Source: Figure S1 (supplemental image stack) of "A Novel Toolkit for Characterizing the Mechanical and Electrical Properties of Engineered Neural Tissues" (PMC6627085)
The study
The authors set up two methods for engineered neural tissue: measuring the stiffness of soft fibrin gels with spherical indenters, and reading membrane potential in living neural cultures with a voltage-sensitive dye, mostly in a microplate reader.

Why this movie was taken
It is a visual check, by microscope, of cells loaded with the dye. Commercial human motor neurons were grown on poly-L-ornithine/laminin, for about 7 days in the general protocol, and incubated with FLIPR Blue for 30 min. The dye enters cells on depolarisation and fluoresces inside, so brighter means more depolarised; hyperpolarisation dims it. Single greyscale widefield fluorescence view, 100× magnification, maximum camera gain, one image every 500 ms (33 frames). Exposure is given as about 150 ms in one place and 250 ms in another. No stimulant is mentioned for this movie; seeding density is not stated. No scale bar or clock.

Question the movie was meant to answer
Does the dye signal of individual cells in the culture change over time or stay steady, and if it changes, where and how?

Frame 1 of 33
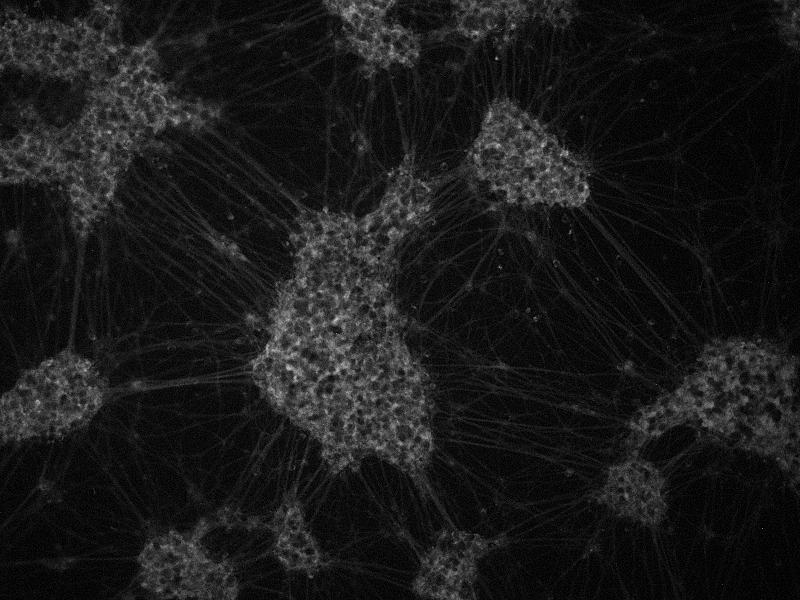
These human motor neurons have gathered their cell bodies into dense clusters and wired the clusters together with neurites, many running as straight, fasciculated bundles that are probably under tension. Over the sparse ground between clusters, thinner neurites form a loose mesh with a few isolated bodies. Neurons generally hold a negative resting potential through K+ gradients and leak channels; Na+ and Ca2+ channels and synaptic input depolarise them, and such clusters can fire spontaneously if synapses are mature enough, which a culture about a week old may not be.

FLIPR Blue reports this potential by moving into depolarised cells and out of hyperpolarised ones. Because that redistribution takes time and images come every 500 ms, the roughly 16 s recording can reveal sustained shifts or bursts, but not single action potentials. No stimulant is mentioned, so any change would probably be spontaneous.

At the start, the dye has loaded somata throughout every cluster: a bright honeycomb surrounds dark, rounded spots, probably nuclei or poorly loaded cells. Neurites are dimmer, as expected from their small volume, while stacked cells add to cluster brightness. A few somata outshine their neighbours, but one frame cannot separate depolarisation from uneven loading or thickness; only change over time within the same cell can.

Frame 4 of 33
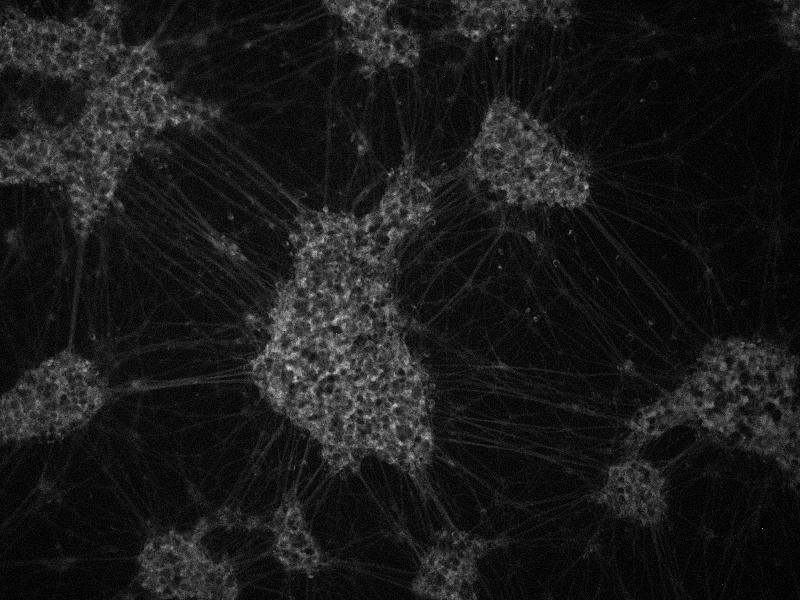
One isolated neuron may be depolarising slightly while the tissue around it does not. The small soma at a neurite junction just below the upper-right cluster is already about three times brighter than the ground and fine neurites around it, and gains roughly 15% over these 1.5 s, in small steps. Neighbouring bodies do not follow it, and the upper-right cluster and the bundles running from it dim by about 10–14% in the same time, so the rise is not a general brightening.

A gradual rise of this size fits FLIPR dye, which takes 4–8 s to re-equilibrate in cultured cells; spontaneous signals in hippocampal cultures correspond to less than 10 mV (PMC3596405). Intrinsic firing, synaptic input or a leaky, stressed membrane could cause it, and so could a small change in how this cell is lit or focused.

The central cluster meanwhile brightens by about 5%. Each cluster keeps its own pattern of bright and dim cells, and there is no burst shared between clusters.

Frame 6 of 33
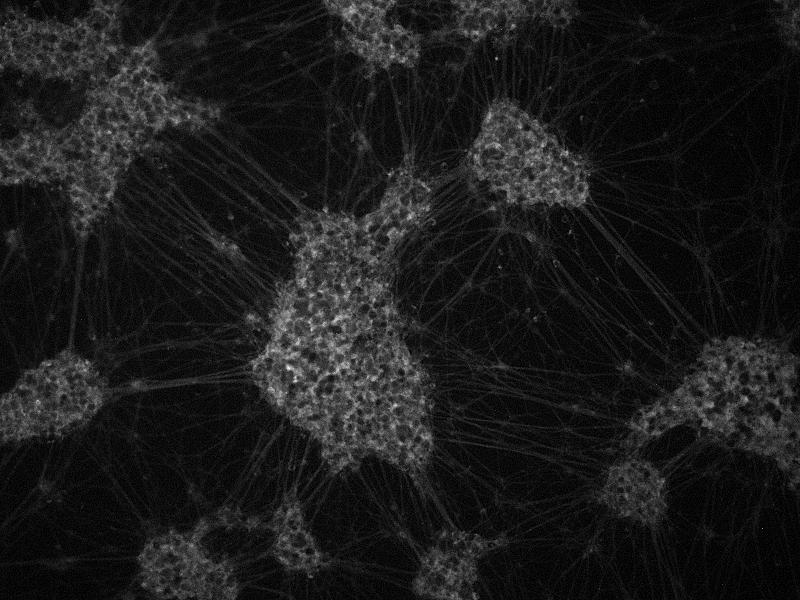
The dye signal rises across the whole right-hand part of the culture between the last two images, in somata and neurites together. The right and upper-right clusters brighten by about 15%, the bundles joining them by more than a third, and the sparse mesh beyond by about a quarter, while the clusters on the left stay level or dim slightly. A regional depolarisation of somata and axons could look like this, but the change ignores the borders of cells and clusters, and fibre outlines become no crisper for their brightness, so refocusing explains it poorly too. More excitation light reaching this side is probably the simplest reading.

The isolated neuron below the upper-right cluster dims by only about 6% and remains far brighter than its neurites, but it loses ground as its surroundings brighten, so its earlier rise is not sustained.

Every cluster's fine pattern of bright cells also changes about twice as much in this step as in the earlier ones. These two images may therefore not be consecutive in real time, and a speed read from the step is unsafe.

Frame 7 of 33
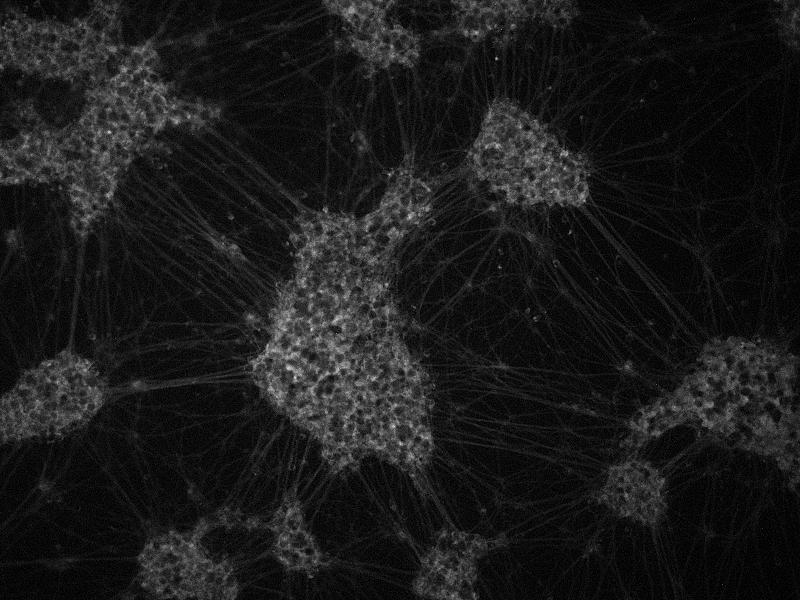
The right-hand part of the culture loses some of its extra dye signal again over this 500 ms. The right cluster dims by about 10%, the upper-right one by about 6%, and the bundles between them by a similar amount, while the upper-left and left clusters hardly change. If whole clusters were repolarising, dye should leave them slowly: in voltage-clamped cells the signal decays over several seconds, about half as fast as it rises (PMC3596405). A 10% loss in half a second, shared by somata and their neurites, fits a change in excitation light better.

The bright somata in the left-middle of the central cluster lose only a few per cent, and the elongated spot on its neck dims. The isolated neuron below the upper-right cluster falls by another tenth, about as much as its surroundings, so it gives no new evidence of its own voltage. No burst starts in one cluster and passes to another.

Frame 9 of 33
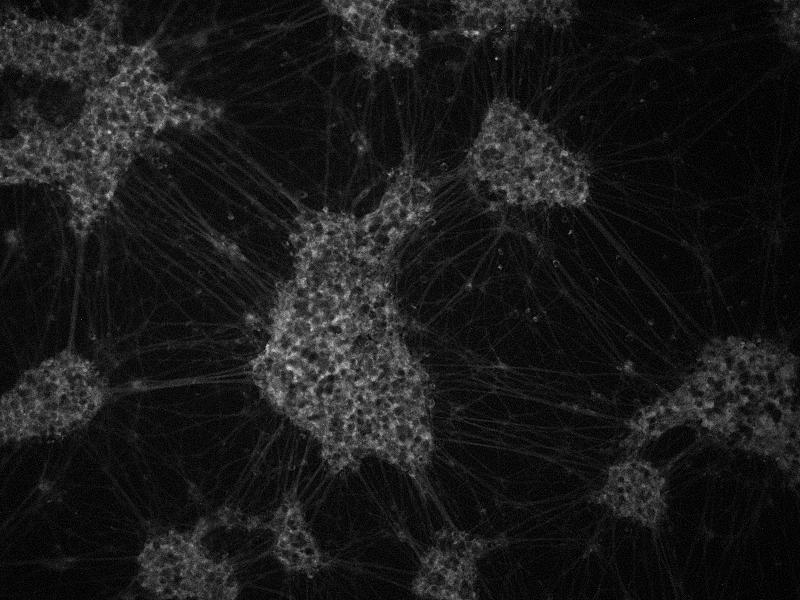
The somata and neurites on the right side of the culture dim together over this second, mainly in its first half, and then stay level. The right and upper-right clusters lose about 9%, and the bundles running between them about a fifth, while the upper-left cluster gains about 5% and the central one barely changes. Hyperpolarisation would draw dye out of somata and axons alike, but it should not stop within one image. The fibres also keep the same crispness relative to their brightness, so a shift of focus off them is not supported; a fall in the light reaching this side remains more likely.

The isolated neuron below the upper-right cluster dims with its surroundings. A small body at a neurite junction between the central and upper-right clusters does the opposite and brightens by about a quarter. That could be local dye entry, but a spot so small at maximum gain needs a longer rise before it counts as a depolarising cell.

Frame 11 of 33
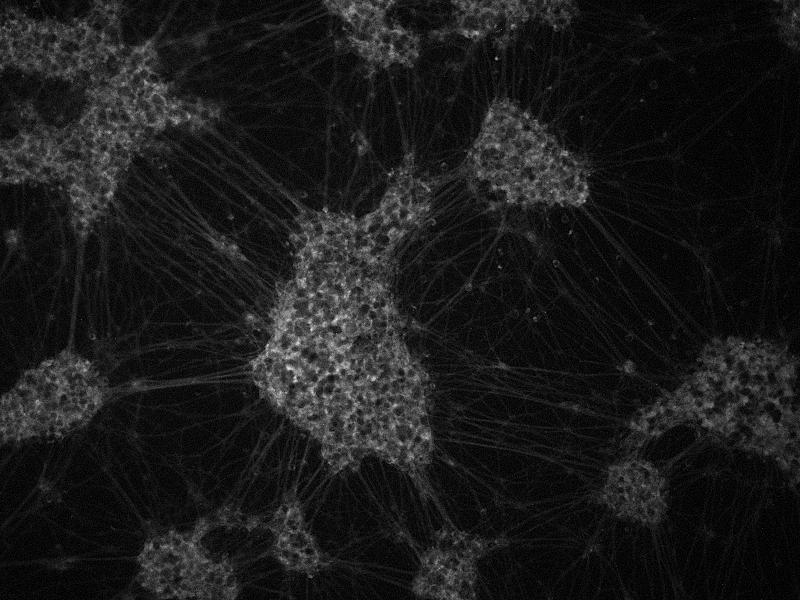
The dye signal now rises in the left half of the culture. In the second 500 ms the left-middle somata of the central cluster brighten by about 9%, the left cluster by 7%, and the bundles tying the central cluster to the upper-left and left clusters by 10–11%. Depolarisation spreading through connected clusters and axons would be an attractive reading. However, the upper-left cluster, at the far end of the same bundles, dims by about 4%, and the rise crosses cells, bundles and sparse mesh at once with no travelling front along any fibre. Uneven excitation light, now stronger on this side, explains the shared gain more simply, since neurite outlines sharpen very little for their brightness.

The right cluster and the mesh beyond the upper-right one stay dim. The small body at the neurite junction between the central and upper-right clusters loses about a fifth in one image, too fast for dye leaving a repolarising cell, which takes seconds, so its earlier rise was probably not a voltage signal.

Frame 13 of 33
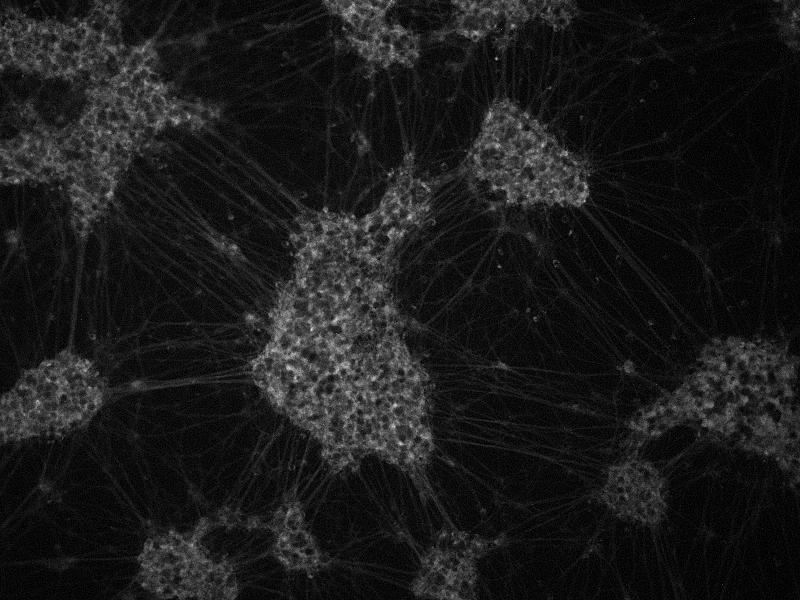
The left-middle somata of the central cluster lose about 10% of their dye signal over this second, and the neurites attached to this side dim with them: the bundles toward the upper-left cluster and the mesh toward the upper-right one both fall by about a tenth. If only the somata had repolarised, the neurites need not follow so closely. Shared dimming could mean hyperpolarisation of whole neurons, but it comes faster than the 4–8 s the dye usually needs (PMC3596405). The light reaching this region has more probably fallen back.

Other parts of the culture move the opposite way. The neck of the central cluster and the upper-right cluster brighten by 5–7%, clusters at the top edge by about 9%, while the small cluster below the right one dims. The small body at the neurite junction returns to its low level. The clusters thus rise and fall out of step, with no burst common to all.

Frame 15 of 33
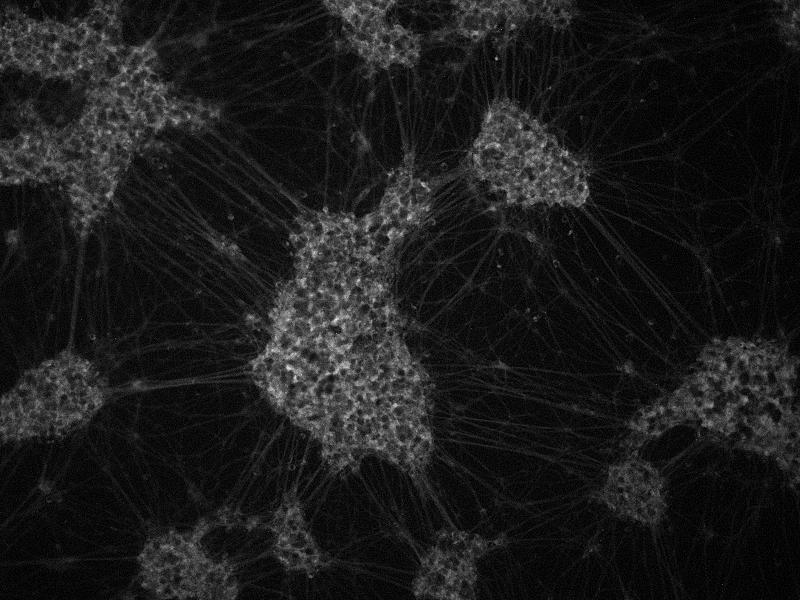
Most of the culture's upper and right-hand side gains dye signal over this second. The upper-right cluster and the neck of the central one brighten by 8–11%, the right cluster by about 8%, and the bundles and mesh around them by 13–22%, while the left cluster dims by about a tenth. The left-middle somata of the central cluster rise by about 7%, so they are part of a wider change and not a group firing alone.

A shared depolarisation of connected clusters would brighten somata and axons together. Yet the gain is similar in sparse mesh and packed somata, and its border does not follow the clusters, which points to uneven light as the probable cause.

One elongated spot on the central cluster's neck rises by about a fifth, more than the cells around it, and the isolated neuron below the upper-right cluster regains its former brightness along with its surroundings. Either could contain a small local depolarisation, but neither can be separated yet from the regional rise.

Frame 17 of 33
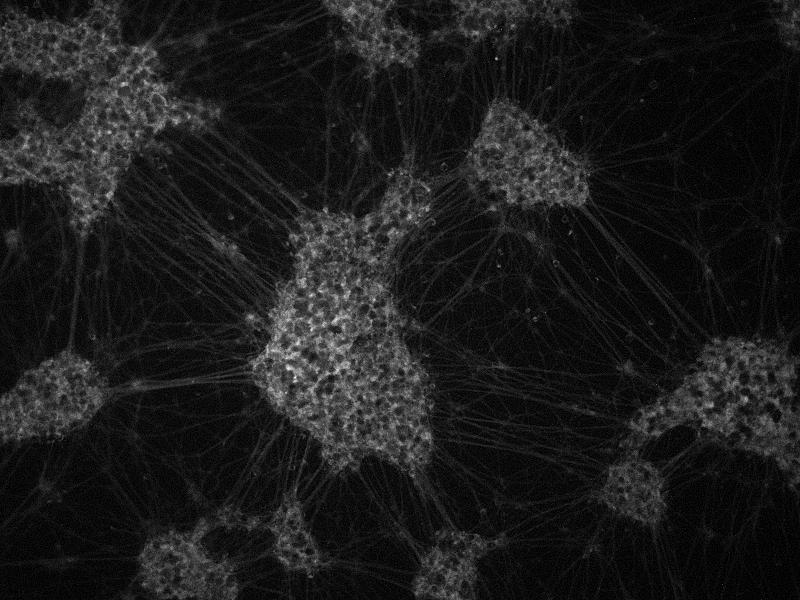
Different clusters of neurons change in opposite directions over this second, so there is no network-wide voltage shift. The upper-right cluster dims by about 12%, mostly in the second 500 ms, with the top-edge clusters and the neck of the central one. The right cluster brightens by about 9%, and the left-middle somata of the central cluster by about 8%, together with the bundles that leave them toward the upper-left and left clusters.

Inhibition at one end and excitation at the other could do this. However, the upper-right cluster loses a tenth of its signal within one image, quicker than dye is known to leave cells, while its cell outlines stay as crisp for their brightness as before. That speaks against both repolarisation and a focus change, and for shifting, uneven light.

The elongated spot on the central cluster's neck falls by about a third over the second, so its rise was not a sustained depolarisation. The left-edge soma of the central cluster stays bright along with its neighbours.

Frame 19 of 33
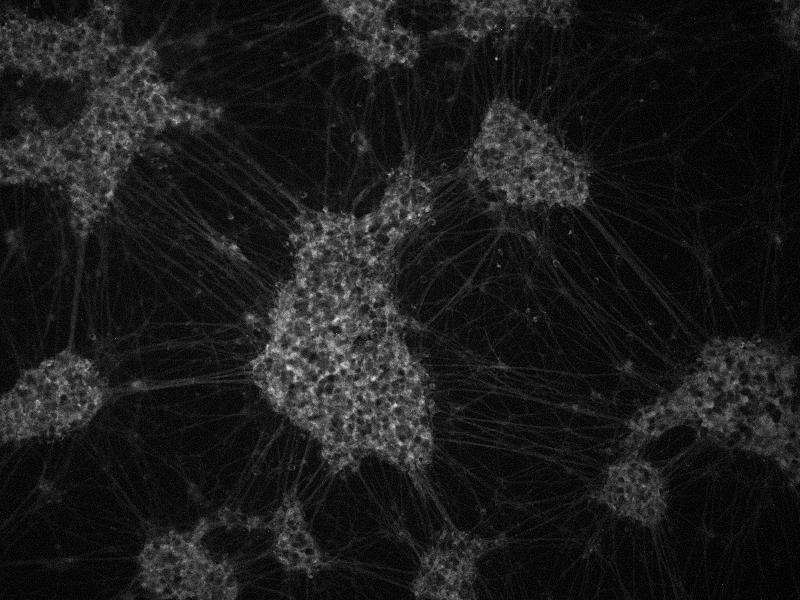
The neurons still show no burst, and the signal keeps shifting from region to region. In the first 500 ms the left-middle somata of the central cluster dim by about a tenth, together with the bundles leaving them toward the upper-left and left clusters. In the second, the lower part of the central cluster, the fibres toward the right cluster and the small cluster below it brighten by 6–12%, while the upper-left and right clusters lose about a tenth. The left cluster rises by about 8% over the whole second.

A maintained depolarisation would have held the left-middle somata bright, because dye decays over seconds even when cells repolarise abruptly (PMC3596405). Their drop in one image, shared with their neurites, therefore weakens a voltage reading. Opposite changes in neighbouring clusters could reflect local excitation and inhibition, but the signal rises in sparse fibres and packed somata alike, as it would if the light were uneven. No brightening travels along the bundles.

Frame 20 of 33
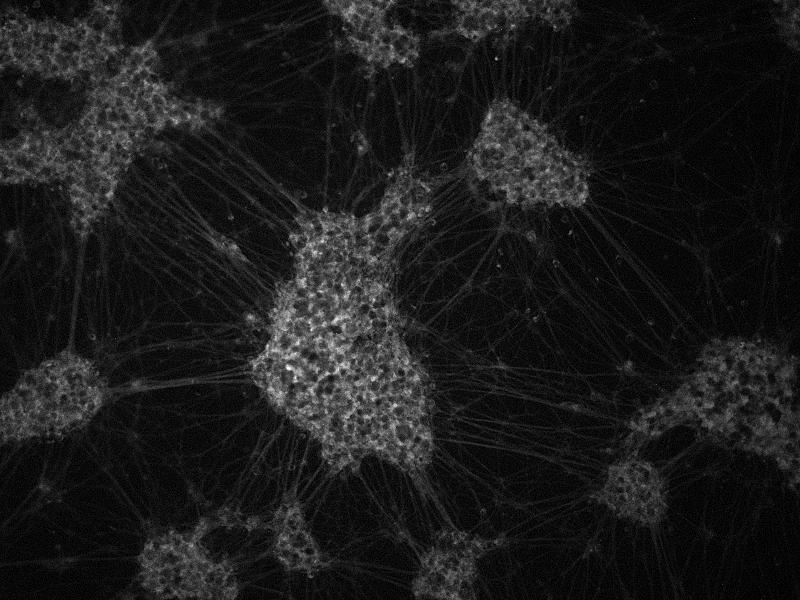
The central cluster brightens as a whole over this 500 ms, by about 7%, from its upper part to its lower right, with the left-middle somata and the left-edge cell gaining about a tenth. The bundles running to the upper-left and left clusters brighten with it. At the same time the right cluster loses about a tenth and the bundles from the upper-right cluster toward it about a fifth, and the left cluster dims too.

If the central neurons had depolarised and excited their partners, the clusters at the ends of their bundles should follow upward, but the left and right clusters go down. Axonal hyperpolarisation on the right, strong enough to remove a fifth of the dye in half a second, is also faster than the dye allows. Both changes fit a patch of stronger light now centred on the central cluster. The left-edge soma's repeated brightness probably means it is well loaded; its voltage is unresolved.

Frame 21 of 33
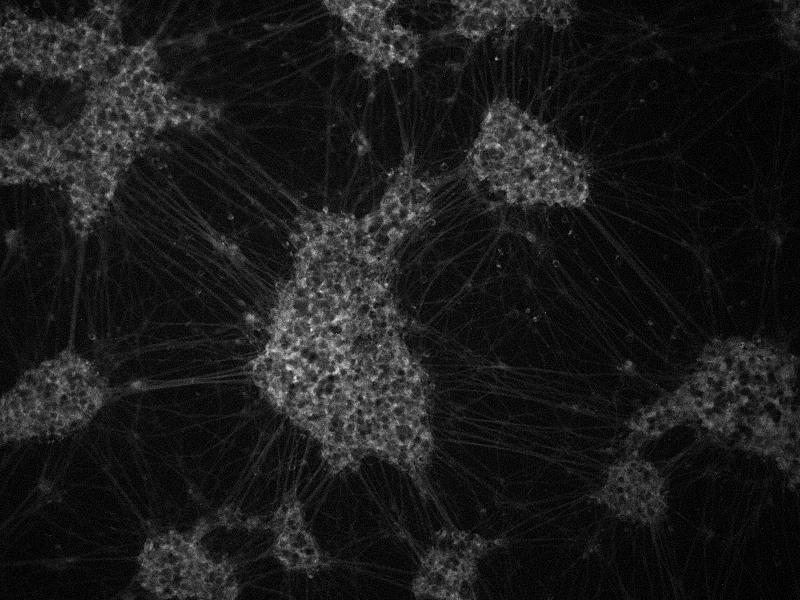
The central cluster's neurons lose the signal they had just gained: the whole cluster dims by about 8% within this 500 ms, and the fibres leaving its right side by about a sixth. The upper-right cluster and those at the top edge brighten by 8–11% and the upper-left one by about 5%, while the right cluster and the bundles leading to it stay at their low level.

Repolarising cells would release dye over seconds, so a rise and fall of this size in consecutive images is hard to assign to voltage. The central cells lose very little crispness beyond their loss of brightness, which gives refocusing little support. A patch of stronger light moving from the central cluster toward the top of the field would explain why the brightness shifts there without anything visible running along the bundles.

Slow network bursting therefore remains unsupported, although spikes too brief for this dye could still occur.

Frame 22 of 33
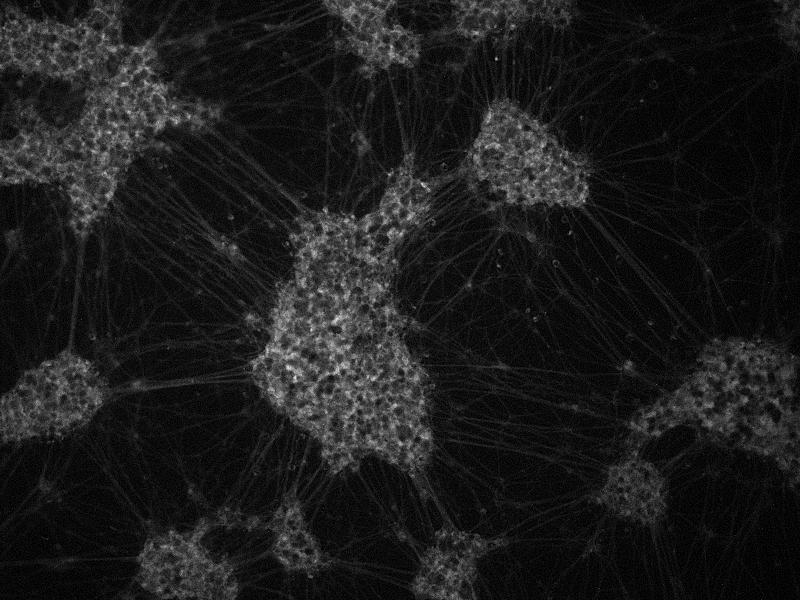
The upper-left cluster brightens by about 11% within this 500 ms, and the clusters across the upper part of the culture stay high: the upper-right one gains a further 5%, and the neck of the central cluster more than a tenth. The left-middle somata of the central cluster, in contrast, dim slightly. The boundary thus runs through the central cluster, between its upper cells and its lower left, and not around it.

A depolarisation shared by coupled neurons would be expected to follow clusters and their bundles. A boundary that cuts through one cluster while joining separate clusters above it points instead to uneven light.

Two spots stand out from their surroundings. The elongated one on the central cluster's neck brightens by more than a quarter, and the small body at the neurite junction between the central and upper-right clusters by about half. A jump of that size in one image is faster than the dye's usual seconds-long entry, so neither can be called a depolarising cell.

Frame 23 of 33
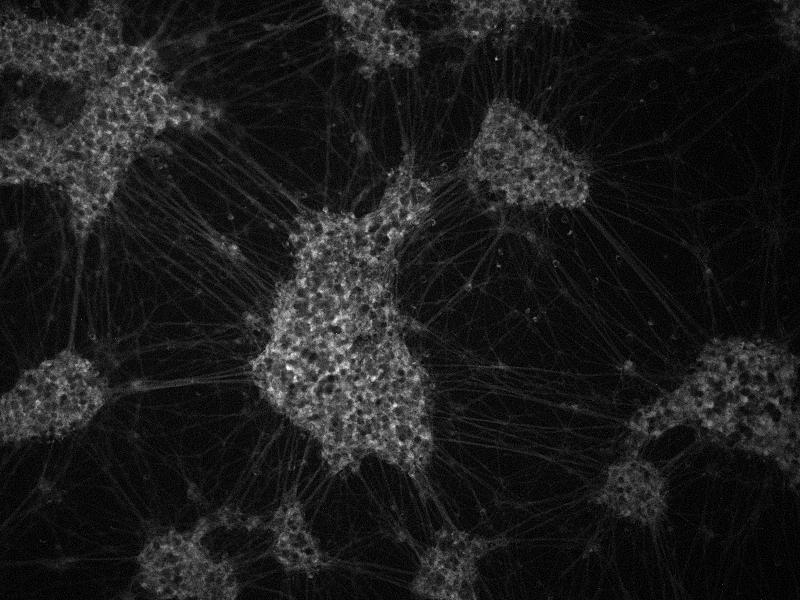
The central cluster brightens by about 8% over this 500 ms in its upper, middle and lower parts together, and the left cluster by about the same. The fibres leaving the central cluster's right side and the bundles on its left follow. The upper-right cluster loses about 13%, reversing its last rise, and the clusters at the top edge dim with it, while the upper-left one stays bright.

The loss in the upper-right cluster is informative. Dye leaving repolarised cells takes several seconds (PMC3596405), so even complete repolarisation should remove much less than 13% in half a second. Excitation light shifting away from it accounts for the speed, and for the neurites changing with the somata.

The small body at the neurite junction between the two clusters is slightly brighter still, whereas the elongated spot on the neck falls back. The bright soma near the central cluster's left edge rises with its neighbours and so reports nothing of its own.

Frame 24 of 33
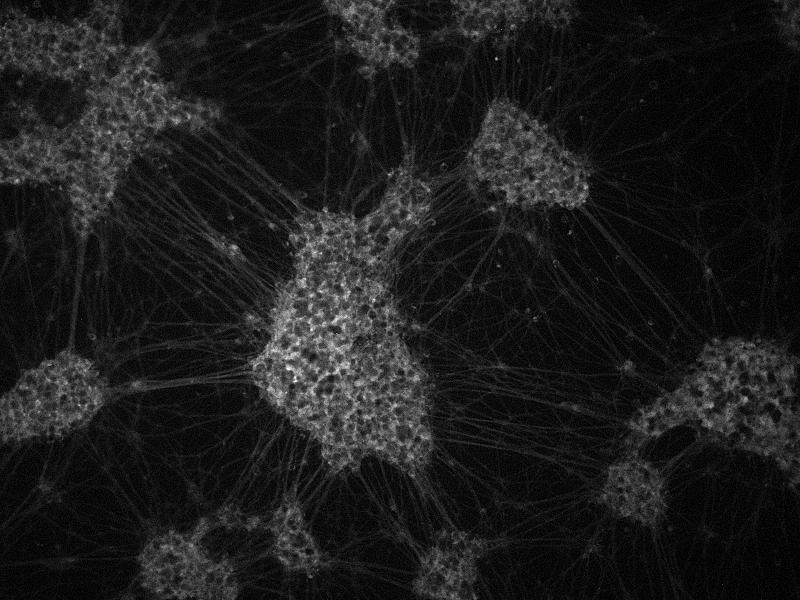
The upper-left cluster loses about 13% of its signal within this 500 ms, while the bundles running from it to the central cluster brighten by about 8%. Axons and the somata they come from would be expected to hyperpolarise together, so a real voltage change in this cluster is unlikely. The drop is also faster than dye leaves cells. Its cells lose only a little crispness, too little for a focus change to explain the dimming.

The left-middle somata of the central cluster reach their brightest so far, as do the bundles between this cluster and the left one, which gain about a fifth. The right cluster rises by about a tenth. Bright neurites and bright somata again share one region, centred now on the left of the central cluster, as a patch of stronger light would produce; a local depolarisation of this group cannot be strictly excluded. The small body at the neurite junction loses a quarter in one image, too fast for dye exit.

